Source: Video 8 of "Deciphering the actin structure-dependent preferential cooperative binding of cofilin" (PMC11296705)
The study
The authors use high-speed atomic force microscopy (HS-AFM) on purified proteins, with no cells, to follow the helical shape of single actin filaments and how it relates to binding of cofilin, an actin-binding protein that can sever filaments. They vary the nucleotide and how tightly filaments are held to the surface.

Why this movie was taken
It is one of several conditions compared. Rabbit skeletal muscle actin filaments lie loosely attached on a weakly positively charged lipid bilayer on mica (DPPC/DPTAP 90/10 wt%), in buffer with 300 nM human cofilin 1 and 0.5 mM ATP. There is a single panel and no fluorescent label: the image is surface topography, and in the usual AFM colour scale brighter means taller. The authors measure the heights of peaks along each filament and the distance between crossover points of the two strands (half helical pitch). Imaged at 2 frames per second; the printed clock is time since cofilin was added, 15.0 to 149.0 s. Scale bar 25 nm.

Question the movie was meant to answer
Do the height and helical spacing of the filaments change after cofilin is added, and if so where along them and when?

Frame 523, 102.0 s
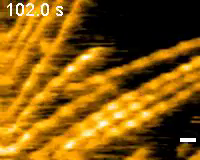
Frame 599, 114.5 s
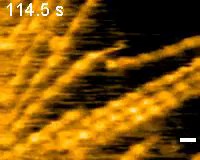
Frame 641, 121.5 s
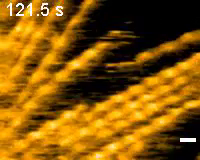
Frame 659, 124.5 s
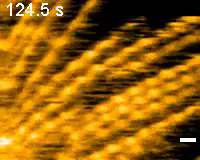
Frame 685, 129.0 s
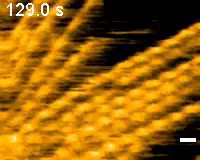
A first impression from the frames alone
The cut end bends and flickers as a unit, suggesting a hinge near the cluster border. After the cut near 107 s, roughly the last 45-50 nm lies at a different angle from the outer filament and is taller (110.5, 114 s). At 121.5 s that stretch thins to a faint streak while the outer part stays sharp, and at 122.0 s it is back as a tall blunt end. The mobile length is close to the two short half helices the notes assign to the cluster. The flexible point may therefore sit at the bare-decorated border, the place expected to be mechanically mismatched. The filament bends there repeatedly without an obvious second cut. A simple loss of bilayer contact at a free end could look the same.

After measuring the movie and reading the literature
Severed actin end tilts; hinge not shown
After one cofilin-treated actin filament broke, its new end lay tilted by about ten degrees and dropped largely out of the picture in 3 of 32 scans, but tests on the readable scans do not support a hinge that lets the end swing as one stiff piece.

One actin filament in this movie is severed at 107.0 s. The first reader proposed that its new end swings on a hinge at the border of its cofilin cluster. Matched bare and fully decorated free ends, the control this idea needs most, were not available, so dependence on cofilin is untested.

Part of the observation is real. After the cut the inner 60 nm lies at a shallower angle than the rest in 24 of 25 readable scans, whereas before it was slightly steeper in 18 of 19. The mean changes from +5.0 to -7.3 deg. The end also looks taller, and its last two peak spacings are 27 and 29 nm, against 34-38 nm further out. That fits cofilin decoration over about two half helices, inferred from height and pitch, not seen directly.

The flicker is rare: 3 of 32 scans lose much of the end, and they do not agree on which part. At 121.5 s the last 50 nm or so is thinned, as the reader said; in another the middle is missing while the tip is drawn; the third is patchy. The microscope draws horizontal lines and the end lies nearly along them, so a brief movement can erase a long stretch. The missing pixels clearly follow scan lines in 1 of 3 (row R2 0.87 against column 0.32), probably in a second, and cannot be assigned in the scan at 121.5 s (0.31 against 0.30).

In the readable scans the hinge gets little support. Neighbouring parts of a stiff flap should tilt together. Their mean correlation is 0.28, inside the range expected without a hinge (0.19-0.63) and lower than in all 300 simulations of a 3-degree hinge; a 2-degree hinge gave values this low in 1.3%. Against this reading, angle scatter is slightly raised (3.95 deg; no-hinge range 2.72-3.76), and the best kink position, though loose, includes the inferred border; a smooth curve fits as well. A weak hinge, or one active only in the lost scans, remains possible.

Another free end nearby and one in Video 9 also streak. Two bare ends were steady for a few seconds but are poor controls. The likeliest account is a loosely held new end that settles sideways, perhaps against the neighbouring tip or nudged by the probe; those causes are untested.

The source paper does not analyse this end: Figure 8B follows another filament earlier, and Figures 8 supplement 1 and 9 show other conditions. Hinge-like bending at cofilin borders is already described in PMC7961102. What is left is one example of a tilted, unsteady cut end.

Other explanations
Rivals 2-4 can act together with the best explanation, so figures do not sum to 100%.

1. True hinge at the bare/decorated border (about 10%). For: mean trace kinks best at x 136, nearly flat over 133-151, which includes the inferred border; slightly raised SD; scan 641. Against: parabola fits equally (SSE 42.5 against 41.8), per-scan kinks scatter over x 115-187, correlations too low for a 2-4 deg hinge. A hinge below 2 deg, or one active only in the lost scans, is not excluded.
2. Uniformly softer decorated tip (about 25%). For: cofilactin is more compliant, as PMC7961102 states; slightly raised SD. Against: an injected uniform bend gave correlations of 0.56-0.65, above the observed.
3. Attraction to the neighbouring free tip (about 35% for the steady tilt). For: the tilt is toward it, the two abut at 112-113 s, and tilt goes with brightness above the tip (r = -0.47, n = 25). Against: that correlation is partly built in, since a raised tip is nearer the neighbour; tilt persists when the two are apart.
4. Dragging by the scanning probe (about 30% as contributor). For: horizontal streaks, square-cut edge. Not testable without error or feedback channels.
5. Splice or repeats: repeats are about three file frames per scan; rejected.

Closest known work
Nearest: PMC7961102 (opened by keyword). Simulations show hinge-like bending next to interfacial subunits after cofilin removal, and the paper says hinge-like motion has been observed at boundaries and linked to severing (citing McCullough 2011, not opened). Same: the hinge idea. Differs: no AFM of a severed end. Left as new: only one example of a tilted, unsteady cut end seen by HS-AFM, with no hinge shown.
PMC4337605 (opened by keyword): HS-AFM of cofilin clusters, 2 nm thicker, about 25% shorter pitch, severing near but not always at borders. Same: appearance of the end and severing; free-end motion not found in the passages read.
PMC10111394 (opened by keyword): review of actin bending, including cofilin.
PMC9068697 (abstract only): cofilactin as a more flexible, hyper-twisted state.

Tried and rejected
My earlier claim that raster scanning explains the flap in general was too wide: it is clear in 1 of 3 lost scans (635), favoured in 625 and undecided in 641. My earlier claim of no excess angle scatter was also too strong: mean inner SD 3.95 deg exceeds the no-hinge 95% range 2.72-3.76.
First automatic trace jumped to the bundle and was discarded; a corridor-limited trace replaced it. Short-window angles (SD about 2.5 deg far out, 6 deg at the tip, no peak) are modulated by the helix, so wider windows were used. Scans 587, 589, 625, 631, 635, 641 and 647 were left out of the variance tests, which removes the largest excursions. Intact baseline extended from 3 to 19 scans. Overlapping windows correlate even without a hinge (intact: 0.37, 0.40, 0.50), so simulations resampled intact traces. SD alone is a weak test. Display sums were not converted to nm. Row/column test uses a coarse vertical alignment. Streak index depends on filament angle, so its bare-end comparison is not decisive.

